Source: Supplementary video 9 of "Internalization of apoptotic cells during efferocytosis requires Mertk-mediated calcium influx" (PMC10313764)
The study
The authors examine how mouse phagocytes take up apoptotic cells (efferocytosis), and test the roles in it of intracellular calcium and of Mertk, a receptor that recognises phosphatidylserine on apoptotic cells indirectly, through bridging molecules.

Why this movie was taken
It compares macrophages with and without Mertk. Left panel: wild-type (WT) bone marrow-derived macrophages; right panel: the same cell type from Mertk-/- mice. Macrophages are loaded with CellTracker (green, a cell dye). Apoptotic mouse thymocytes, made with dexamethasone, are stained with TAMRA (magenta) and added just before imaging. Neither dye reports calcium or actin. Coloured arrowheads, when present, follow the same thymocyte over time. Live time-lapse confocal microscopy at 37 °C; the on-screen legend says one image every 10 s for 30 min (the methods and figure legend mention 1 h). No clock is visible in the two frames seen. Scale bar 20 µm. Panel labels and the legend text are part of the frame.

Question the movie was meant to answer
How do macrophages of each genotype interact with apoptotic thymocytes over time, and does the course or timing differ between WT and Mertk-/-?

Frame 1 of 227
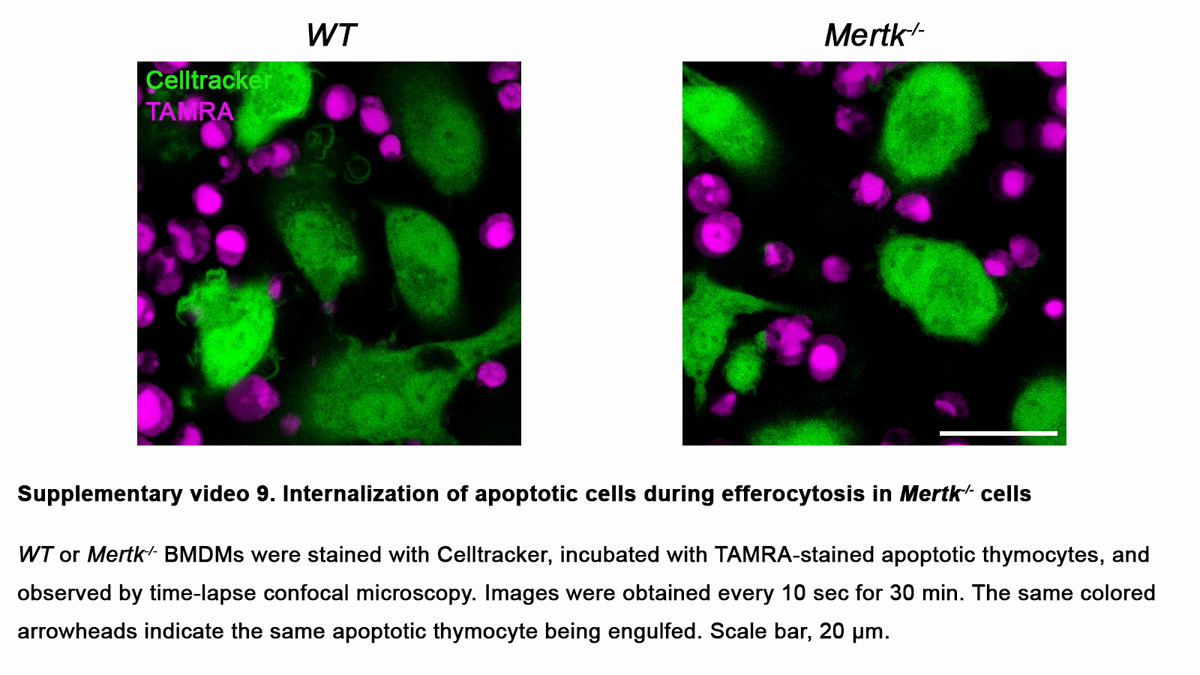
Macrophages are meeting dying thymocytes here, at the start of efferocytosis. Dexamethasone has driven the thymocytes into apoptosis: many are shrunken, with TAMRA concentrated in dense caps, balls or fragments that probably mark condensed, breaking nuclei. Apoptotic cells expose phosphatidylserine, and from other work, Gas6 and protein S bridge it to Mertk, whose kinase signalling helps drive the Rac- and actin-dependent growth of a phagocytic cup. Integrins can bind or signal too; Tim4 tethers corpses on peritoneal macrophages, but one study found none on bone marrow-derived macrophages, where Mertk itself tethered (PMC4669813). The test is therefore which step fails or slows without Mertk: capture, cup formation, closure, or later processing of the corpse.

At this moment most thymocytes lie free between the macrophages, and none is clearly enclosed in either genotype. Contact has begun in both: in WT, a strongly ruffling macrophage touches several corpses, with faint TAMRA among its folds; in Mertk-/-, thymocytes abut the edge of the central macrophage and others cluster beside the one at the left. Thin CellTracker-filled loops near WT cells are probably membrane ruffles or cups cut by the optical section, since they hold no TAMRA. The Mertk-/- cells look smoother, but a few cells at one instant cannot tie that to genotype. Binding without Mertk therefore looks possible; uptake remains to be seen.

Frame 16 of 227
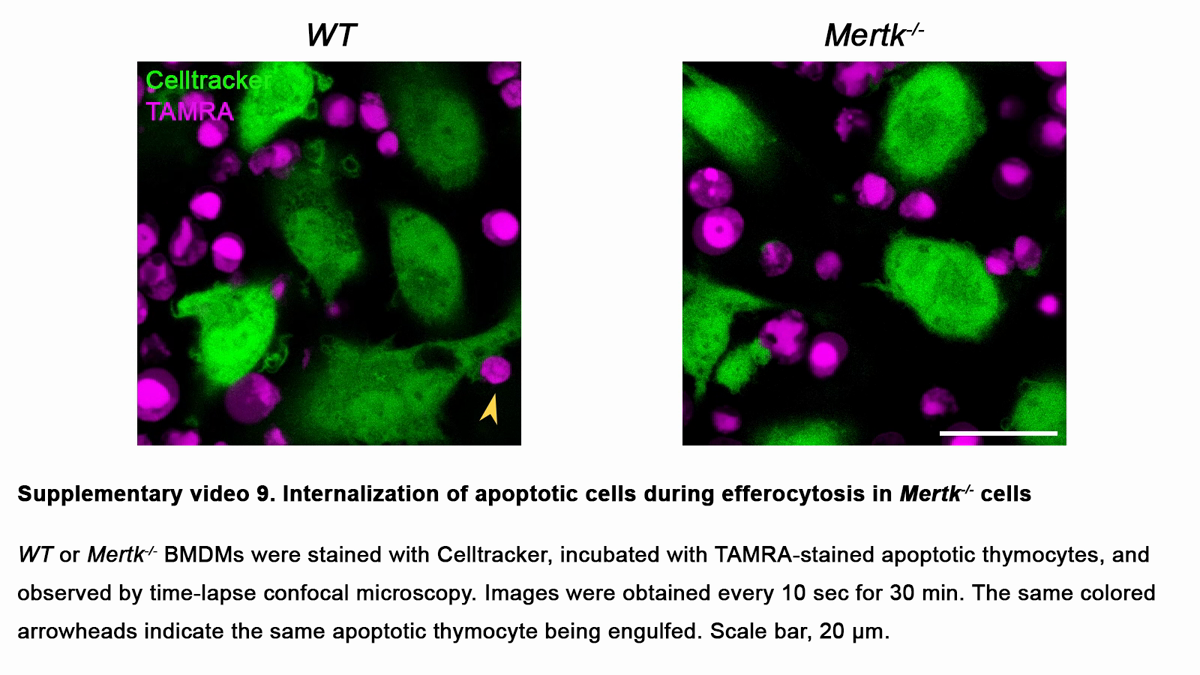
Efferocytosis is still at the contact stage: macrophages of both genotypes are probing thymocytes, and no corpse has clearly become enclosed. The marked WT thymocyte now sits against the thin arm of the spread macrophage, whose margin pushes a small CellTracker-filled projection toward it. This is probably tethering or the start of a cup, with phosphatidylserine-dependent signalling and actin growth beginning locally, though neither is reported here. The corpse's rim remains mostly bare.

The strongly ruffling WT macrophage keeps remodelling its folds from frame to frame, while the corpses at its border stay outside. The small WT ring contracts without any TAMRA inside, so it is more likely a ruffle or closing macropinocytic cup than a corpse-containing phagosome.

In Mertk-/-, the central macrophage reshapes and extends fine spikes on the side away from its attached thymocytes, which remain at its edge. Loss of Mertk has therefore not abolished protrusion or contact, but no difference in uptake can be judged yet.

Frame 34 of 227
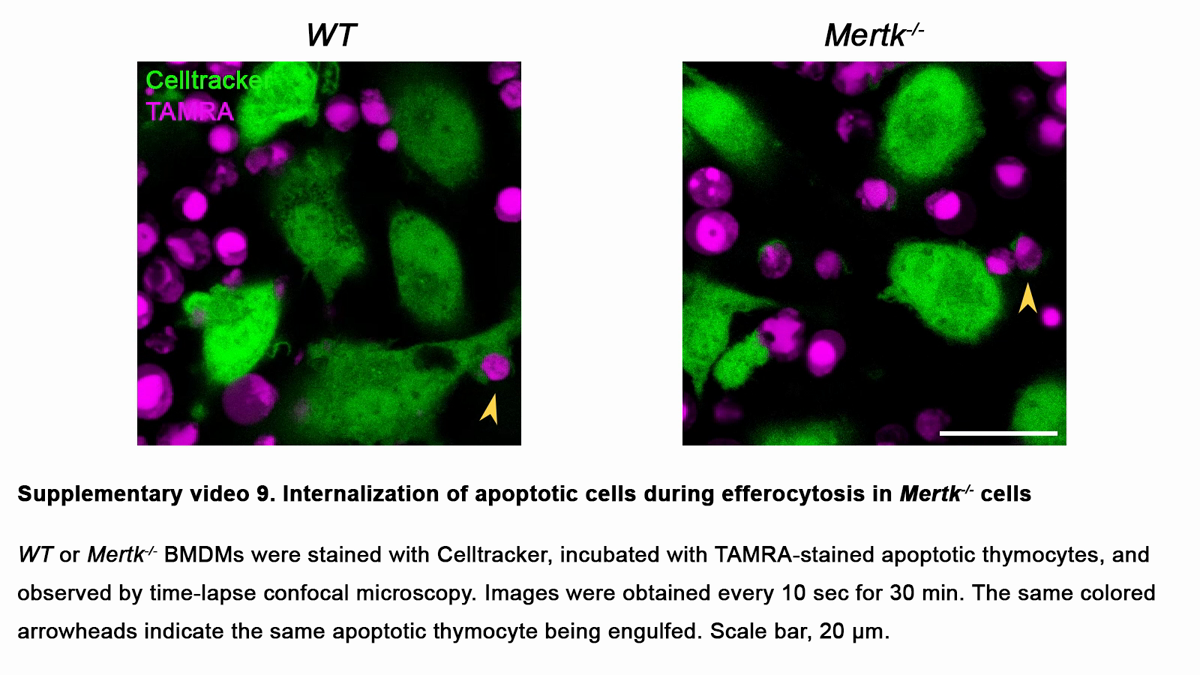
Efferocytosis is moving from contact to early cup formation in WT. The spread macrophage now holds its marked thymocyte closer, with CellTracker-filled cytoplasm along the side facing the arm and starting to curve around it. The outer side is still bare, so the corpse is not enclosed. Local actin growth probably drives this slow advance.

Faint TAMRA has also appeared within the outlines of the ruffling macrophage and the spread one, and it persists. These may be corpses being drawn down from the upper surface into the focal plane, but one optical section cannot separate uptake from a corpse lying on top.

The Mertk-/- macrophage keeps its two neighbouring thymocytes close. The outer one, now marked, gains a thin, incomplete CellTracker edge, probably a fine macrophage process reaching past the inner corpse. Similar edges on thymocytes lying apart from any macrophage body make that link uncertain. Without Mertk, capture and perhaps early wrapping thus still look possible; closure remains untested in both genotypes.

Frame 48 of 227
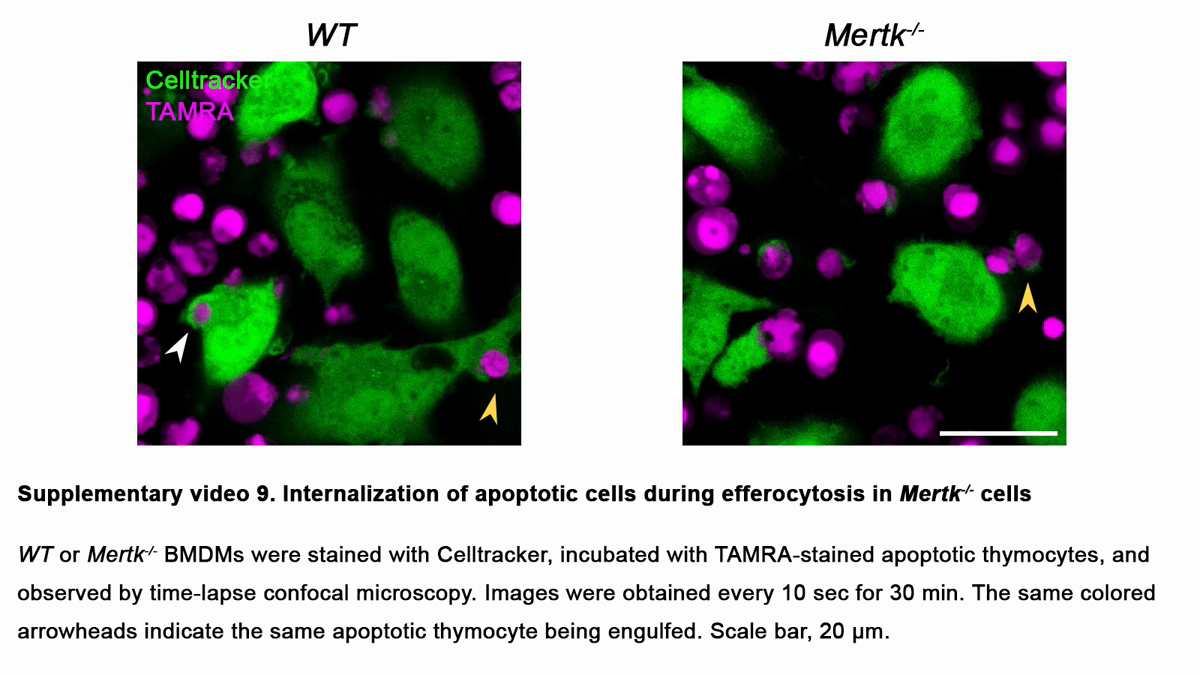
WT macrophages are now progressing through engulfment. In the ruffling cell, the faint TAMRA beneath its folds has become a distinct round corpse (white arrowhead) with CellTracker-filled cytoplasm around most of it. It has probably sunk in from above as folds closed over it, though one section cannot prove sealing. The spread macrophage's arm has broadened around its marked thymocyte, so the cup now borders much of the corpse; the outermost side is too thin to call closed. The TAMRA-free cavity beside it may be a vacuole or a gap between joining protrusions.

The faint TAMRA at the spread macrophage's far end, which I had considered possible uptake, now sits at its margin, so it was more likely a corpse drifting through focus. Two thymocytes at another WT cell dim and pick up CellTracker at its edge, perhaps early overlap.

The Mertk-/- macrophage blunts its distant spikes yet keeps both corpses outside, with no clear cup advance. Contact persists without Mertk, while wrapping appears to lag in this cell.

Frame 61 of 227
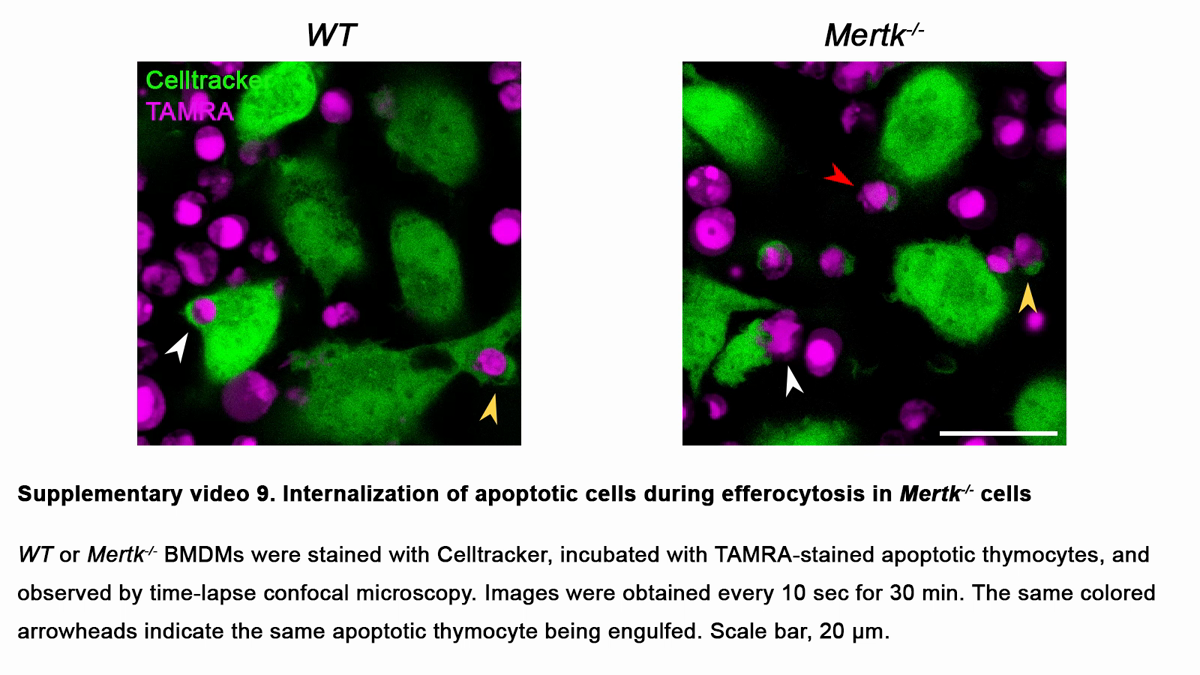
WT macrophages are bringing two cups close to closure. In the spread macrophage, cytoplasm now borders the marked thymocyte on its formerly bare outer side, as advancing cup margins probably converge beyond it. In the ruffling cell, the corpse becomes brighter and wider, consistent with its settling deeper into the focal plane, and a CellTracker-filled rim separates most of it from the outside; its folds have also largely smoothed. A third uptake is under way at the upper macrophage, where cytoplasmic lobes replace the two thymocytes at its edge and their TAMRA nearly vanishes. The cell has probably pushed under or over them, moving them out of the focal plane. Sealing is still unproven in one section.

Mertk-/- macrophages hold only partial cups. The central cell's outer thymocyte gains a clearer CellTracker crescent on the side away from the cell body, covering about a third of its rim, while the inner one stays at the margin. The small macrophage pushes a blunt process into the notch of its newly marked corpse (white), which otherwise stays bare, and the red-marked corpse has a small edge. Crescents on two isolated thymocytes lengthen and carry flaps, which fits thin, motile sheets from macrophages lying out of plane better than debris. Cups therefore start without Mertk but lag, in few cells.

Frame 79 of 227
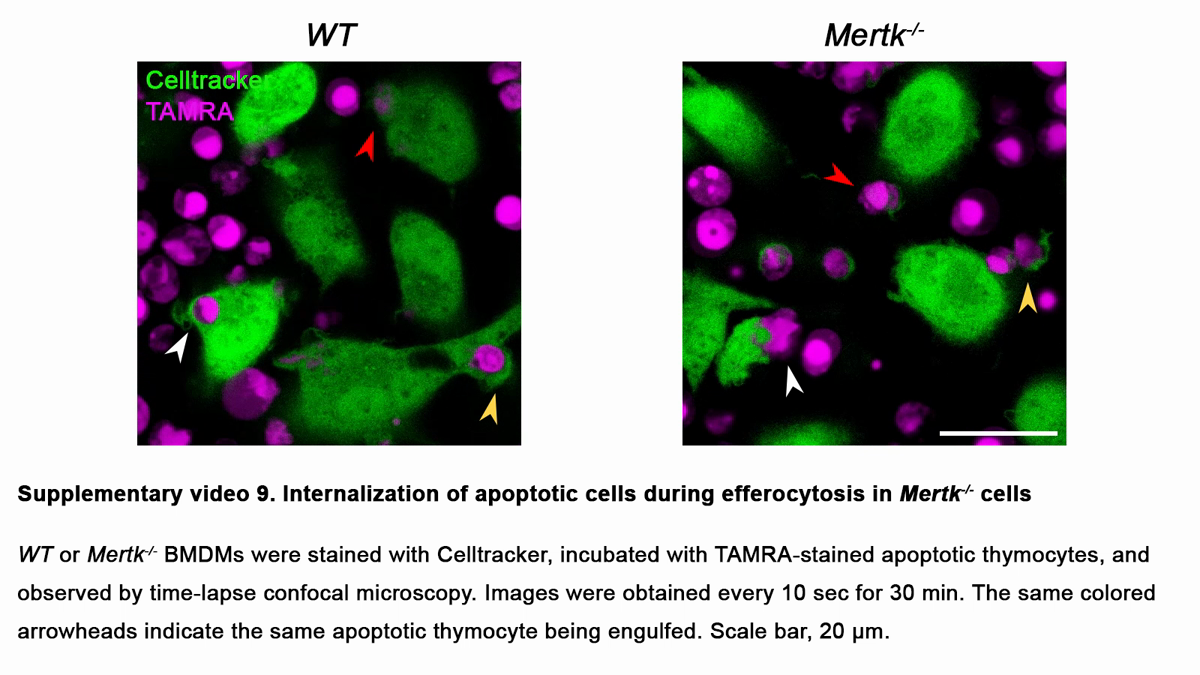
WT macrophages are holding two corpses in nearly complete cups, while the upper macrophage draws in its pair. In the spread macrophage, cytoplasm stays around the marked thymocyte and thickens on its outer side, making this probably a closed or closing phagosome. In the ruffling cell, the corpse shifts slightly inward while thin loops unfurl just outside it. Cup-margin membrane is therefore still active, probably through local actin remodelling, and sealing remains unproven. The newly marked corpse (red) and its smaller neighbour reappear faintly inside the lobes that covered them, at the places where the two thymocytes had dimmed, so they are most likely the same two, returning to the focal plane within the cell. Among the spread macrophage's far folds, thin TAMRA streaks persist and lengthen, as captured corpse fragments would, whereas the separate round body beside them has drifted away.

Mertk-/- macrophages still hold corpses in partial cups. The CellTracker crescent on the outer thymocyte now follows about half its rim and opens into a wavy fold projecting away from it, and the small ruffled macrophage keeps reshaping against its corpse with little further advance. On one isolated thymocyte, a thin crescent extends toward a ring. Membrane motility and early cup growth thus persist without Mertk, but none of the marked targets is surrounded.

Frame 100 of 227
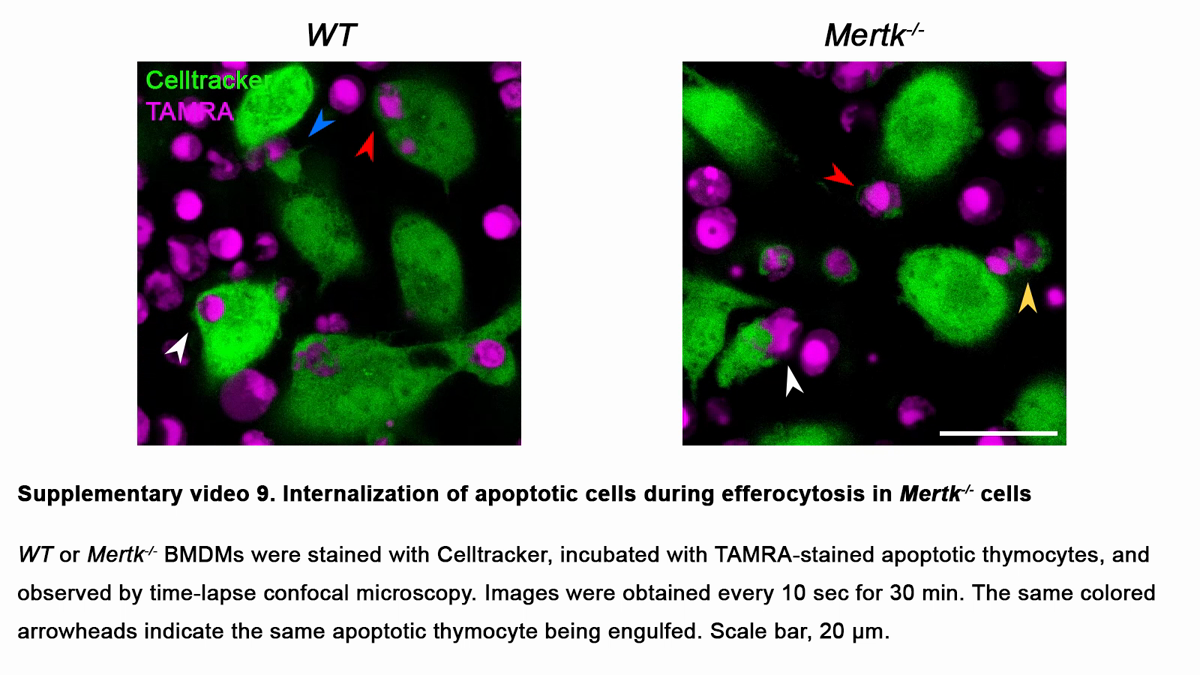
WT macrophages are now taking in several corpses at once, so an occupied cup does not stop a cell from engaging another target. In the upper macrophage, the red-marked corpse and its smaller neighbour brighten, and the cell's margin closes smoothly outside both; they are probably moving into the focal plane as the cell finishes surrounding them, about 6 min after its lobes first overlapped them. In the spread macrophage, the streaks at the far end gather into a lobed cluster surrounded by cytoplasm as the folds there smooth, which supports capture of a fragmented corpse. The ruffling cell withdraws most loops outside its corpse and keeps a continuous-looking rim, as expected once a cup closes, though sealing is not shown. A newly marked corpse (blue) is held between two macrophages, with a ruffle reaching it.

Mertk-/- macrophages are advancing some cups slowly. Around the outer thymocyte, the wavy fold settles back into a thick crescent that now covers about three-quarters of the rim, and cytoplasm fills the gap between it and the inner corpse. One isolated thymocyte has gained a nearly complete CellTracker ring, probably from a macrophage sheet out of plane. The small macrophage smooths its ruffles and still covers only about a third of its corpse's rim. Contact can therefore progress to wrapping without Mertk, but unevenly.

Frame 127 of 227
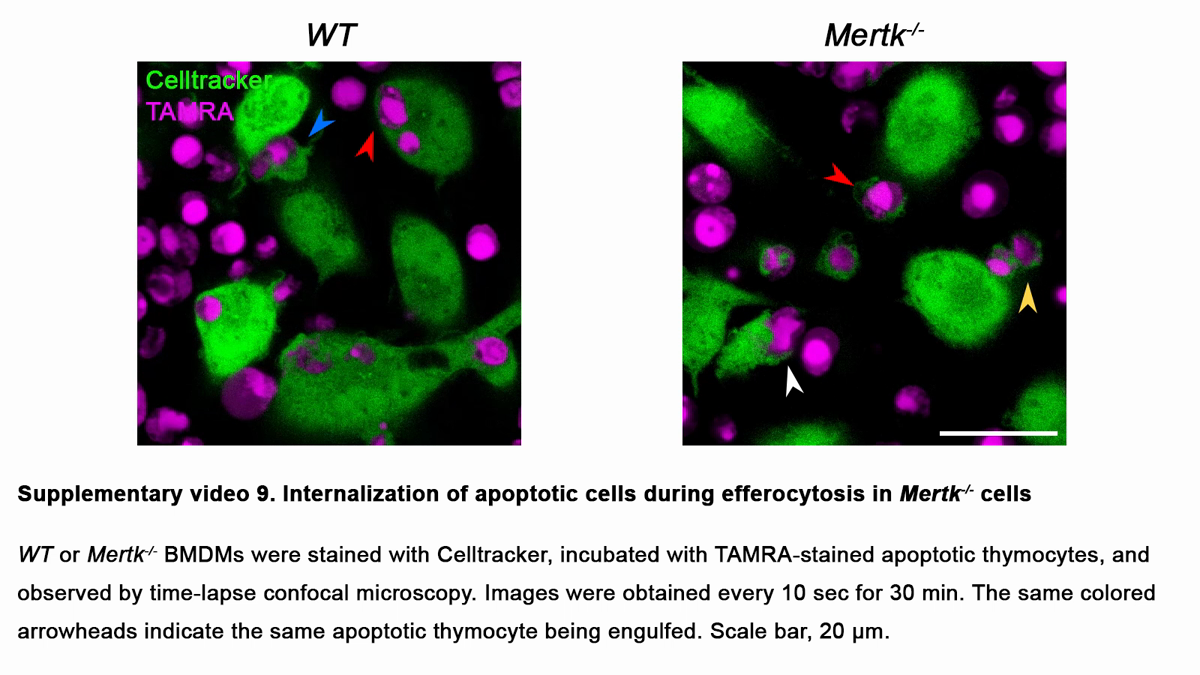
WT macrophages are still loading corpses, and earlier uptake does not stop later uptake. In the upper cell, both TAMRA bodies grow brighter and wider and exclude CellTracker as sharply bounded cavities within the cytoplasm, as expected for phagosomes fully in the focal plane. The spread macrophage gradually reveals another TAMRA body, beside its fragmented cargo, while its marked corpse stays surrounded. The adjoining TAMRA-free cavity, present from the start, narrows; whether it is a vacuole or a gap is unclear. At the blue-marked corpse, the lower lobe broadens and sends out thin processes, an active cup that remains open. The ruffling cell keeps its corpse near its edge, with no visible breakdown yet.

Mertk-/- macrophages are now wrapping several corpses. Around the central cell's outer thymocyte, CellTracker forms a thin, nearly complete ring, and a second rim starts around the inner one. The small cell sends a finger along the lower side of its corpse, the first clear advance beyond its early contact. Thin loops spread around about half of the red-marked corpse, and the ring on a nearby isolated thymocyte thickens into a ruffled sheet. That growth and folding fits living macrophage membrane better than an adherent fragment. Cup growth thus continues without Mertk, slowly, and closure is unproven.

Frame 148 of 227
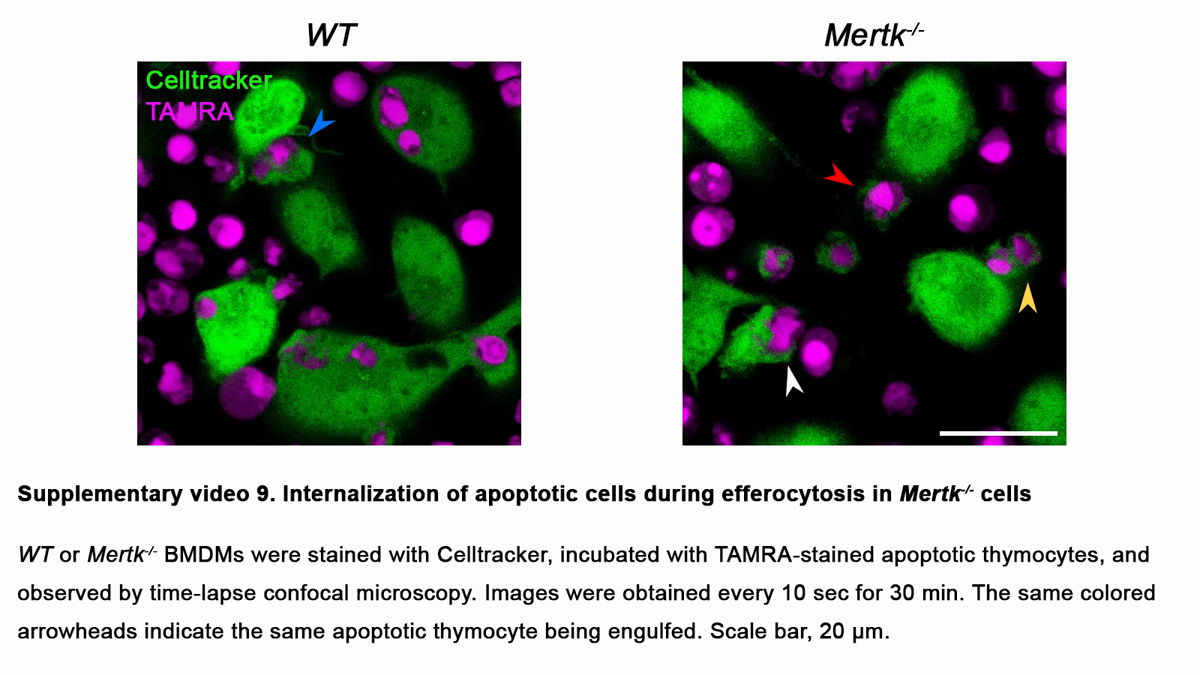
WT macrophages are mostly retaining captured corpses while one new cup continues to advance. At the blue-marked corpse, the lower lobe rounds up and its CellTracker-filled cytoplasm covers more of the formerly exposed corpse, while thin processes lengthen beyond it. This fits cup margins spreading over the target with filopodia or retraction fibres beside them, but the side facing the upper macrophage prevents a call of closure. The upper cell keeps both TAMRA bodies inside its outline, now without visible change, as expected after internalization. The ruffling cell's corpse shows a smaller, dimmer profile, so it is probably shifting out of focus; shrinkage or early digestion is less certain. That cell also raises fresh ruffles near another corpse, so membrane activity continues after the first capture.

Mertk-/- macrophages keep wrapping at several sites. The small white-marked cell lengthens its finger along the lower edge of its corpse and raises cytoplasm beside the upper edge, so more than half the rim is now bordered. The central cell's two corpses still bulge from its main body, but their CellTracker rims have joined each other and now meet the cell edge, which makes them a cup of that cell. Around the red-marked corpse, the thin loops thicken into a patchy border.

